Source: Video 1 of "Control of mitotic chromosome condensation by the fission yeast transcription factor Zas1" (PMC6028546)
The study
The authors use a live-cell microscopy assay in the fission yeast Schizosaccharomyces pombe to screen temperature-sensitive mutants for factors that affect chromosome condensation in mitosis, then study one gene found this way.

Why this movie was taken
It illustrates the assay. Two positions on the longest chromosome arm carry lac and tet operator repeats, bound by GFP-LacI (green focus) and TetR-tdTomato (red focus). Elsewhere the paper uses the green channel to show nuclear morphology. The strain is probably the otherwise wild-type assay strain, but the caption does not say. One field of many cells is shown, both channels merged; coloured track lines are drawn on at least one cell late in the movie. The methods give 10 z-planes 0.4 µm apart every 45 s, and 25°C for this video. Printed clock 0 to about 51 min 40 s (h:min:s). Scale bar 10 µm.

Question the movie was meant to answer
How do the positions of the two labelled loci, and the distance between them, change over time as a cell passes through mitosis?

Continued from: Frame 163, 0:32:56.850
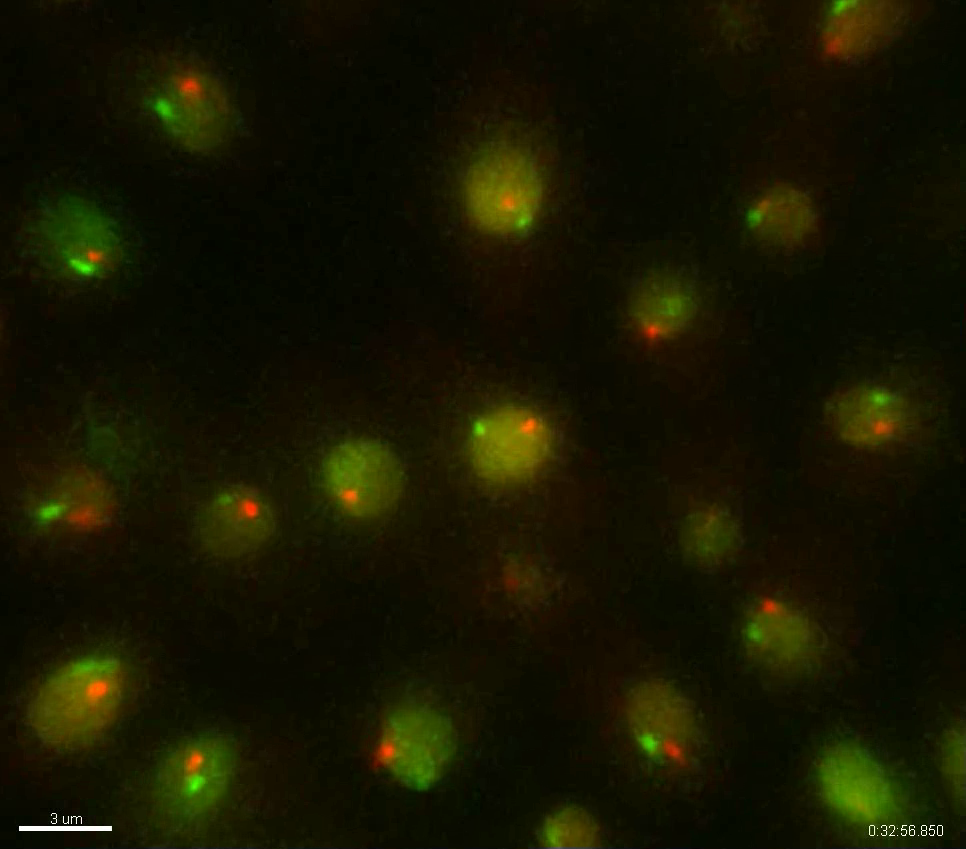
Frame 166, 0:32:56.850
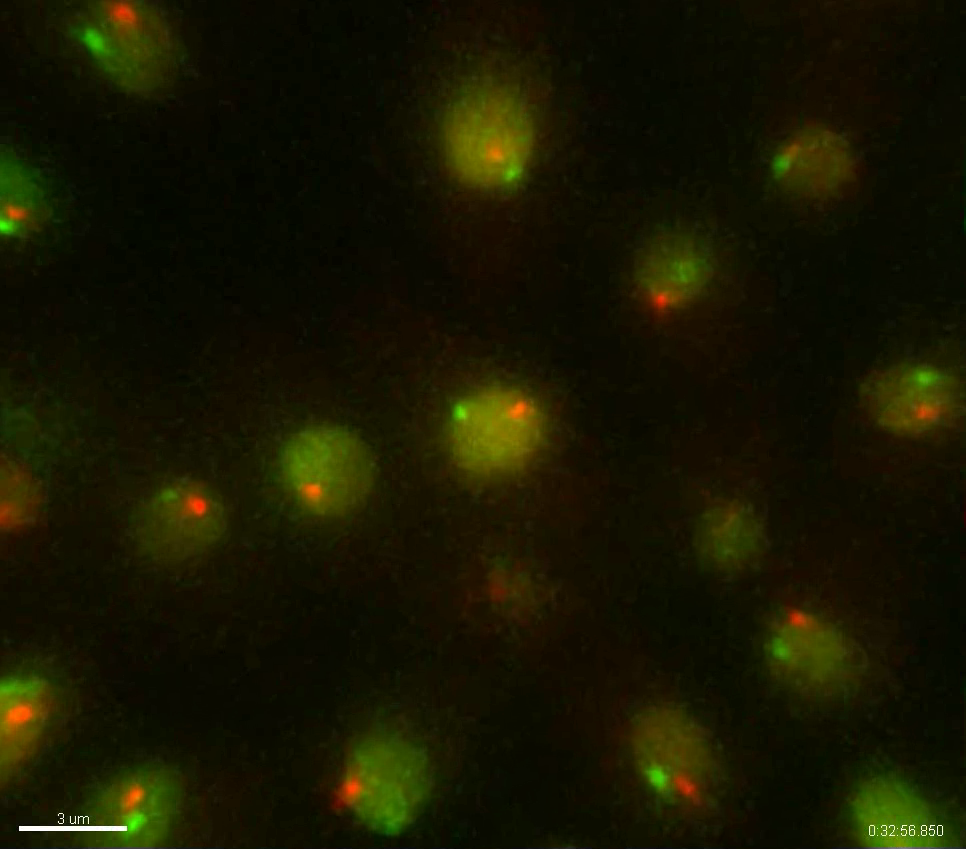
The chromatin is still paused at 32:56.850. The view only enlarges around the central bright nucleus, where lac and tet remain about 1.6 µm apart against the scale bar in a nucleus roughly 2.8 µm wide. The interval between the loci therefore spans more than half the nucleus, as expected if the arm is not yet condensed. This gives a clear starting distance if this cell is followed into mitosis.

The nuclei also differ in their balance of diffuse GFP-LacI and TetR-tdTomato, probably because cells express or retain different amounts of unbound repressor. This matters for the assay: the nucleus beside the central one has a clear tet focus but no distinct lac focus. Its lac array could overlap tet, or be hidden by the GFP-LacI background, so an apparently single focus cannot be taken as condensed chromatin.

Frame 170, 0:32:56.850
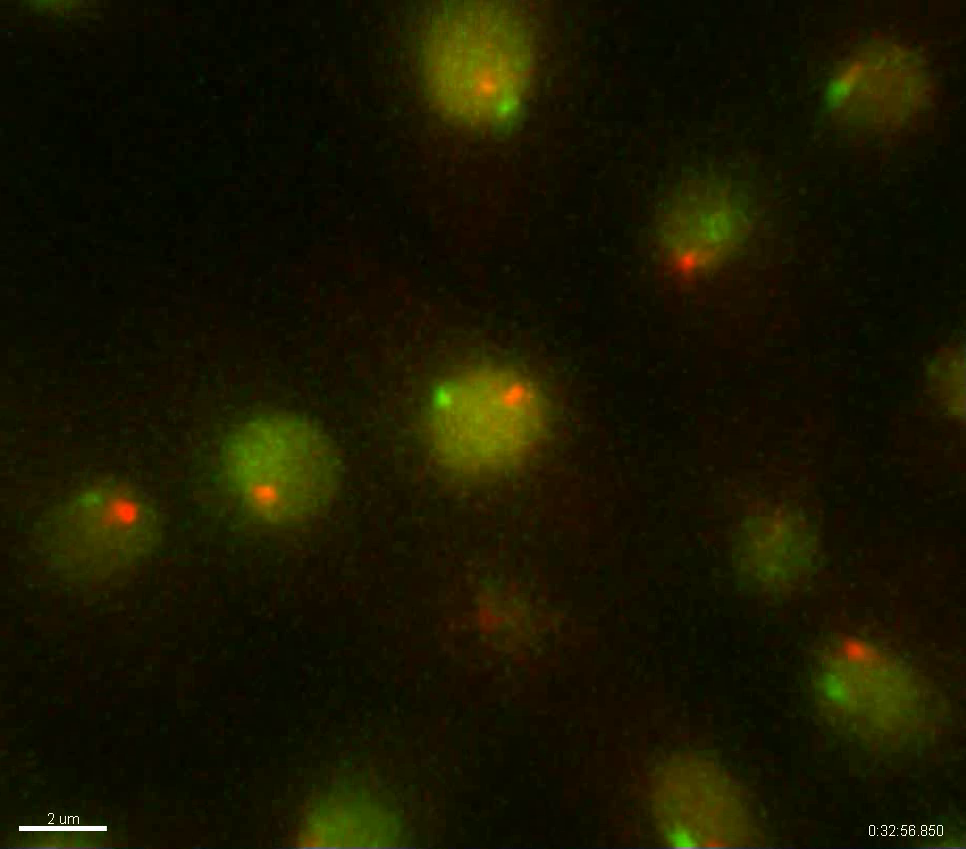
The chromatin is still paused at 32:56.850, with only the view enlarging. In the central nucleus, lac and tet remain about 1.7 µm apart against the scale bar, so the arm has neither condensed nor opened.

That nucleus shows one compact lac focus and one main tet focus with a small side lobe. If the cell is in G2, as its large round nucleus suggests, each focus probably contains two replicated sister arrays held together by cohesin, too close to resolve. The lobe could be slight sister separation or local array shape, and one time point cannot decide.

The lac focus sits right at the rim of the diffuse reporter, and a smaller nucleus nearby has its tet focus at the rim too. These loci may lie near the envelope, or beside a nucleolar region with less diffuse reporter. Neither structure is labelled, so this remains a guess.

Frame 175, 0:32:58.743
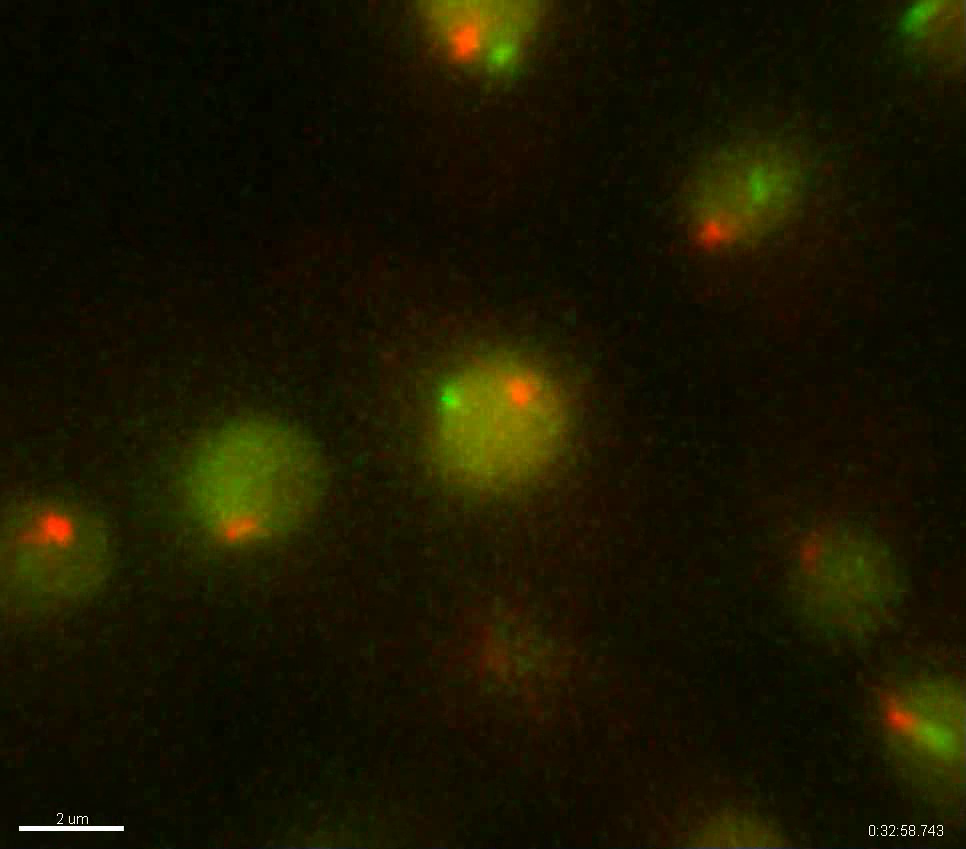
Chromatin is moving again, and the loci shift inside nuclei that keep their size and round shape. In the central nucleus, still about 2.6-2.7 µm wide, lac and tet draw in from about 1.6 to 1.3 µm. This could be the start of condensation, but neighbours show steps nearly as large in both directions: one pair widens from about 1.05 to 1.25 µm, while another shortens slightly and swings round. Random motion of flexible interphase chromatin is therefore an equally good explanation until the shortening persists.

The nucleus beside the central one shows this mobility: its tet locus moves roughly 0.3-0.4 µm outward to the nuclear rim and lengthens into a bar. The central tet focus loses its side lobe, which favours changing array shape over stable sister separation. The clock advances only about 2 s, but stacks were taken every 45 s, so these shifts probably span more time and should not be read as speeds.

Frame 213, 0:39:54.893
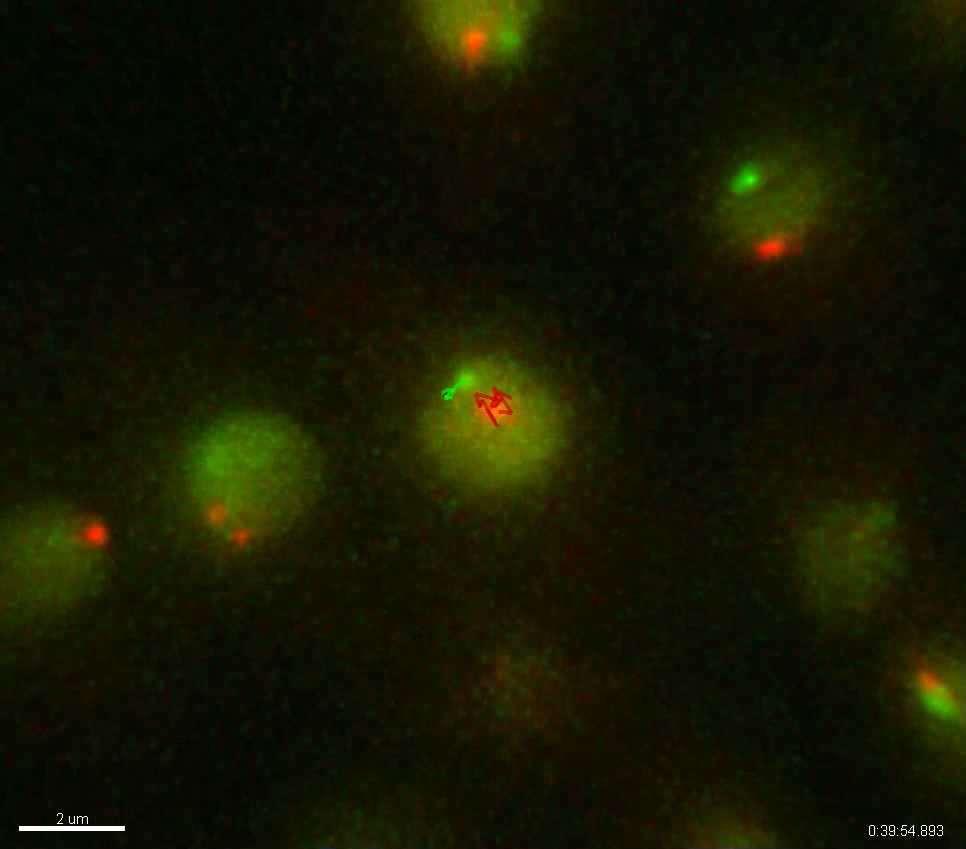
The chromosome arm in the central nucleus is still flexing, and it has not clearly condensed. Its lac–tet distance falls from about 1.3 µm to 0.9 µm between 34.6 and 36 min and to 0.5-0.6 µm at about 37 min, then reopens to roughly 1.0 µm near 39 min and is about 0.8 µm now, in a nucleus that stays round. The net shortening could be an early sign of condensation, but the reversal argues against a locked compact state. A round neighbour's pair similarly closes from about 1.3 to 0.9 µm and then opens to 1.4 µm.

The tracks show that the two loci move differently. TetR-tdTomato zigzags within a patch about 0.7 µm across, while the lac locus hardly moves until a final slide of roughly 0.4 µm along the nuclear rim. Lac may be loosely held near the envelope, so tet makes most of the distance changes.

The central tet signal is briefly two spots about 0.3 µm apart at 34.6 min. In the nucleus beside it, tet splits into two foci, merges and splits again, now about 0.6 µm apart. Replicated sister arrays parting transiently would explain both, though a stretching array could look similar.

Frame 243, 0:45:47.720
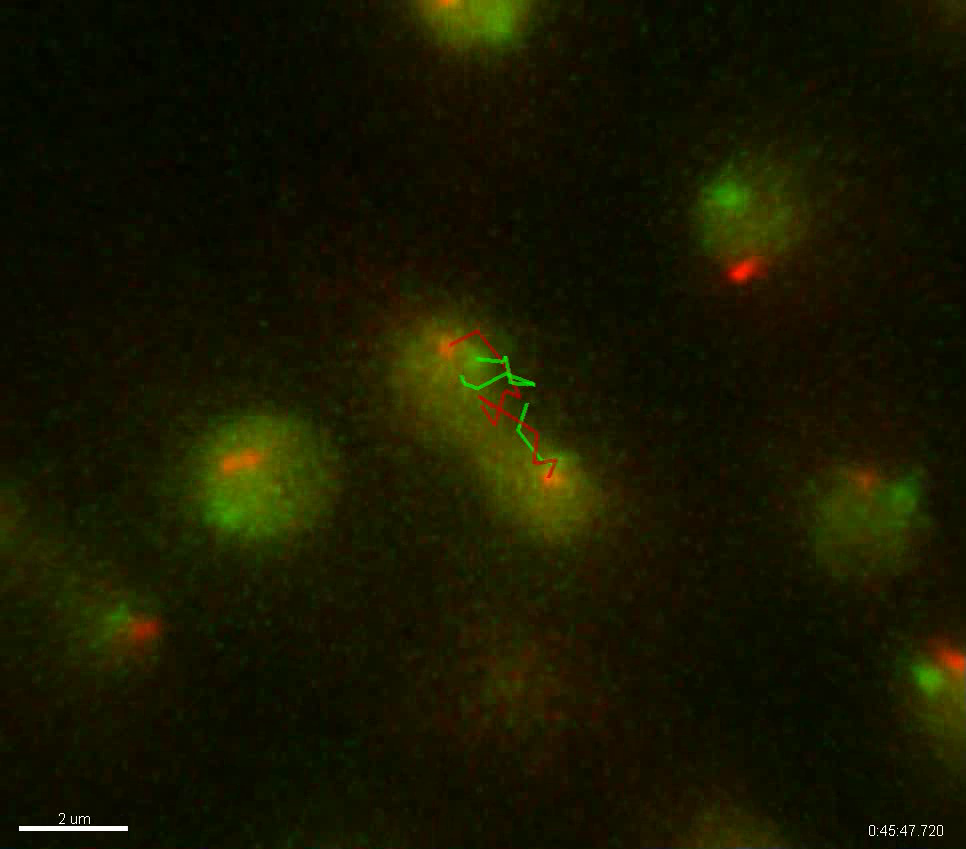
The central cell enters anaphase, so its tracked arm now gives the sequence the assay is after. Its nucleus stays round with lac and tet about 0.7 µm apart until 41 min. At 42:04 lac and the brighter tet spot close to only 0.35 µm, the shortest spacing so far, while a second, weaker tet spot suggests the sisters are already parting. At 42:51 the nucleus broadens and two tet foci are clear, 0.8 µm apart; by 43:27 lac has split too. The sister tet foci then move to 2 µm, 2.7, 3.0 and now 3.1 µm apart, as the nucleus stretches into a dumbbell about 5.4 µm long, probably pushed by the spindle.

The close approach just before splitting, after 1.6 µm at 33 min, is the best candidate for condensation, though it is one projected time point. Within each sister set, lac then lies about 0.4-0.7 µm from tet, on the side away from the pole. Tet may be nearer the centromere, with the trailing arm slightly stretched. Lac slid over 1 µm along the nuclear edge before splitting, so my idea that it was held there was too strong.

A second cell, at the edge of the enlarged view, divides almost in step. At 42:04 its foci lie in the order tet, lac, lac, tet, with the sister tet foci 1.6 µm apart, the lac foci 0.7 µm apart and each lac about 0.5 µm behind its tet. The visible daughter then moves off with tet leading. Two round neighbours do not divide, including the one with the repeatedly splitting tet signal, so that splitting was not anaphase.

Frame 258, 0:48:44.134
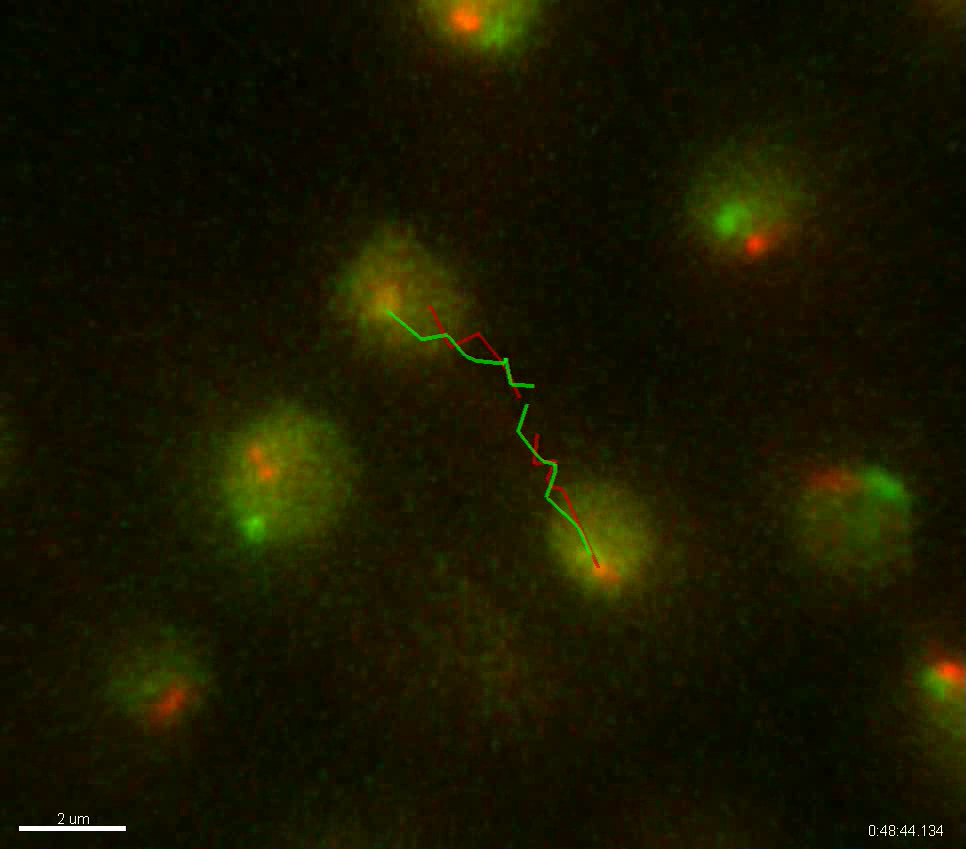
The central cell completes nuclear division, and its sister chromosome arms travel apart in compact form. The dumbbell's bridge thins by 46:46, and by 47:21 two rounded daughters look separate; both retain diffuse reporter, as expected if each keeps an intact envelope, though a very thin link would not be seen. The sister tet foci go from about 3.1 µm apart to 3.5, 4.2, 5.1 and now 6.5 µm. Most of this gain follows nuclear separation, as expected if anaphase B spindle elongation, unlabelled here, keeps pushing the poles apart.

In each daughter, lac is now nearly merged with tet, about 0.3-0.4 µm away, against up to 0.7 µm early in anaphase. Lac has closed its poleward lag, as an arm that was stretched during separation and then recoiled would do, although projection and faint lac signal limit this estimate. In budding yeast, arms stretch in early anaphase and recoil with condensin's help (PMC2938479).

The second dividing cell also reaches the daughter stage: its visible nucleus rounds up with tet leading and lac about 0.5 µm behind. A round neighbour's lac–tet distance shrinks steadily from 1.4 to about 0.65 µm. This could be early condensation, but interphase motion has produced similar shortening. The nucleus with the doubled tet signal merges and splits it again without dividing.

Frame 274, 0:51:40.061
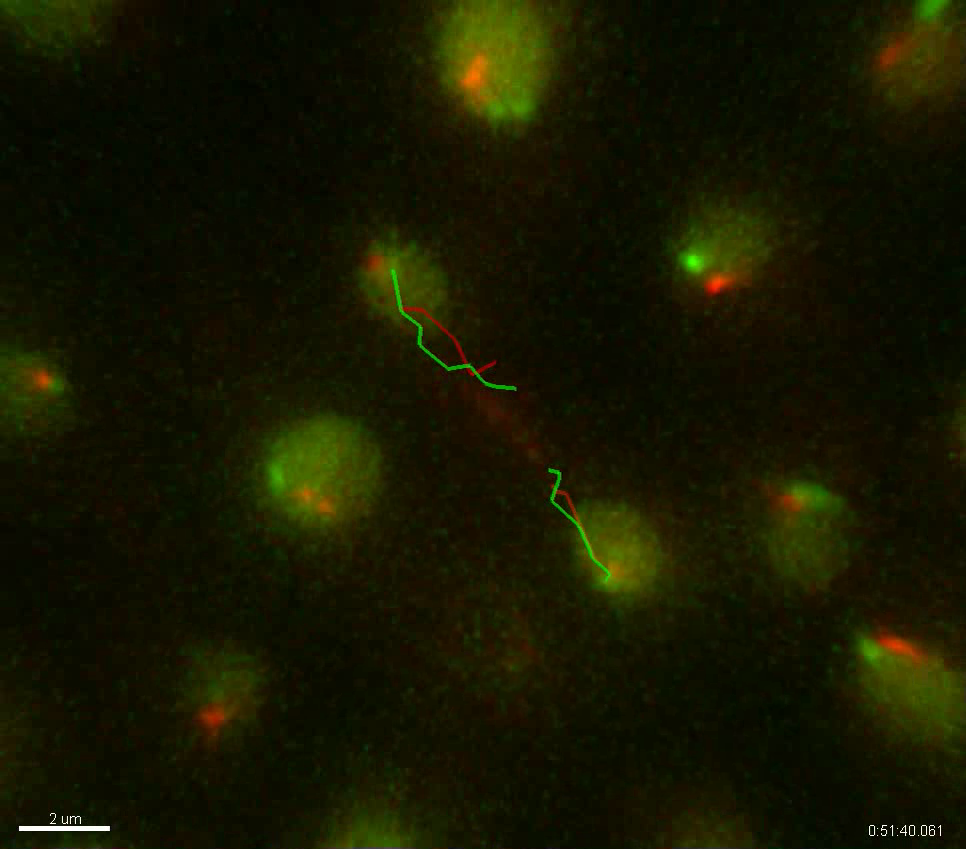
The divided cell carries on through late anaphase B, with the still-unseen spindle probably pushing its daughters apart. The sister tet foci move from 6.5 µm apart to about 6.9 µm at 49:43, 7.8 µm at 50:18 and 8.6-8.8 µm at the end. This is roughly 0.7-0.9 µm/min, slower than the 1.5 µm/min or so just after the daughters separated. Tet stays at the outer, pole-facing side of each daughter, as expected if centromeres lead the arms.

A faint tdTomato streak becomes clear along the axis between the daughters from about 49:30. GFP-LacI is barely raised there, although both reporters fill the nuclei, so the streak is unlikely to be plain nucleoplasm. TetR-tdTomato held in a thin nuclear bridge or along the spindle midzone would fit, but neither is labelled. An earlier divided cell with GFP-rich nuclei showed a similar streak for a few minutes, so this is probably a normal late-anaphase feature.

By their tracks, lac and tet stay about 0.2-0.4 µm apart in each daughter, though the lac foci are faint. The arm therefore seems still compact, and decondensation is not seen before recording ends.

The neighbour that reached 0.65 µm holds near 0.7 µm but stays round, so its shortening is not shown to be mitotic. The nucleus with doubled tet also does not divide.

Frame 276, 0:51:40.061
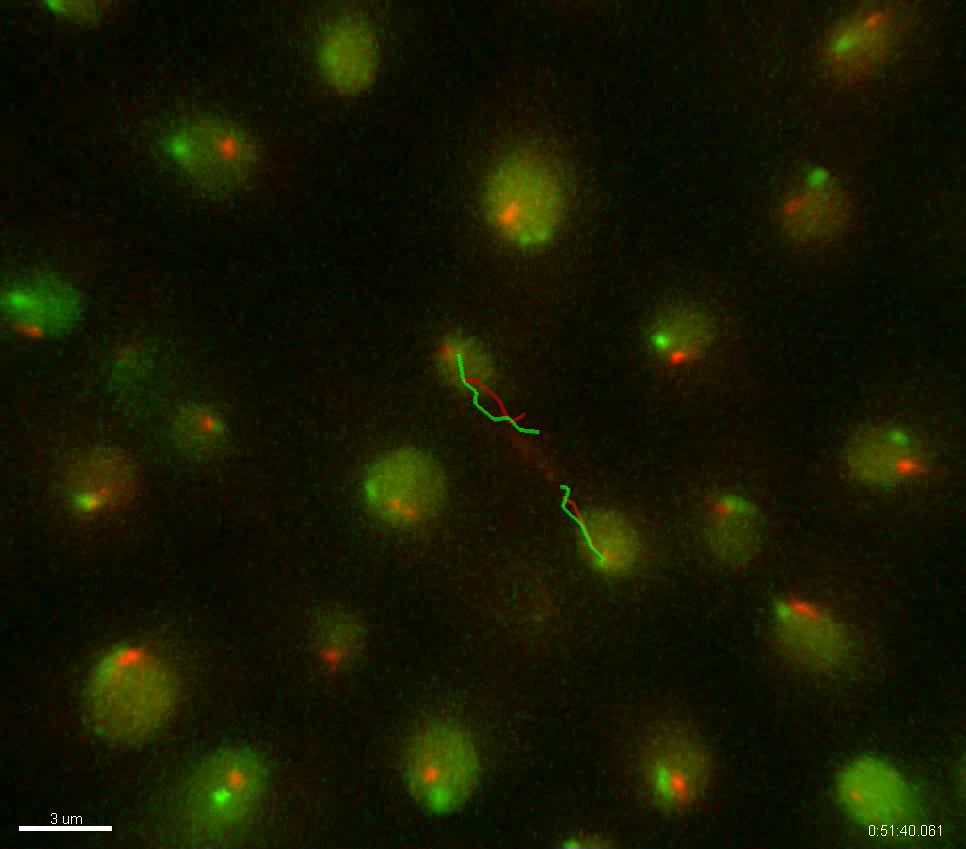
The chromosomes are paused: the clock stays at 51:40.061 while the view widens, so nothing moves or decondenses, and the tracked sister tet foci stay about 8.5 µm apart against the scale bar.

The wider view sets the divided cell against its neighbours. Each daughter nucleus is about 2 µm wide, against roughly 2.6-3 µm for the larger round nuclei, as expected if a closed nucleus shares its volume between two daughters. Lac and tet are only about 0.2-0.4 µm apart in each daughter by the tracks, whereas undivided nuclei range from near overlap to about 1.6 µm. The daughters therefore sit at the compact end of the range, consistent with condensed arms, but overlap with some neighbours shows again why each cell must be followed through time.

Both daughters of the second cell, which entered anaphase at about 42 min at the edge of the enlarged view, are now visible. They are two small nuclei about 8.4 µm apart, each with a tet focus, lying either side of where that cell's single nucleus was. One oval nucleus holds lac toward one end and tet toward the other, without matching sets at both ends, so its shape alone does not indicate sister separation.

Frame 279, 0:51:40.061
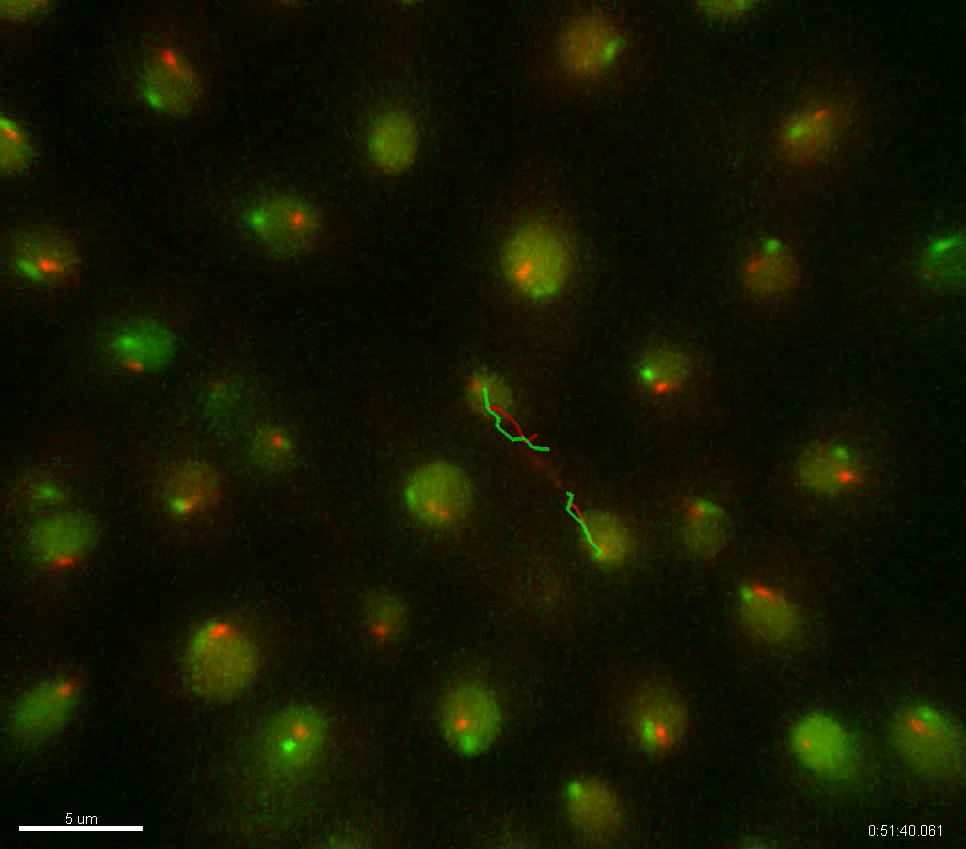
The chromosomes are still paused at 51:40.061 while the view widens, so no locus has moved and the tracked arms have neither decondensed nor separated further: the sister tet foci remain about 8.5 µm apart against the scale bar.

More of the population comes into view, and almost every added nucleus is a single round or oval body. No nucleus here is caught as a rod or dumbbell, but that phase lasts only a few minutes, so one instant cannot show that divisions have stopped; the second divided cell, whose two small nuclei lie beside the tracked one, shows that they had not. One newly visible oval nucleus has tet at only one end, and a faint nucleus with a lac focus partly overlaps a brighter one with tet at its far rim. Neither is convincing as anaphase; the second is probably two neighbours at different depths.

In many undivided nuclei at least one locus lies at the rim of the diffuse reporter. This suggests that the arm often runs near the envelope or a reporter-poor nucleolus, though neither is labelled.

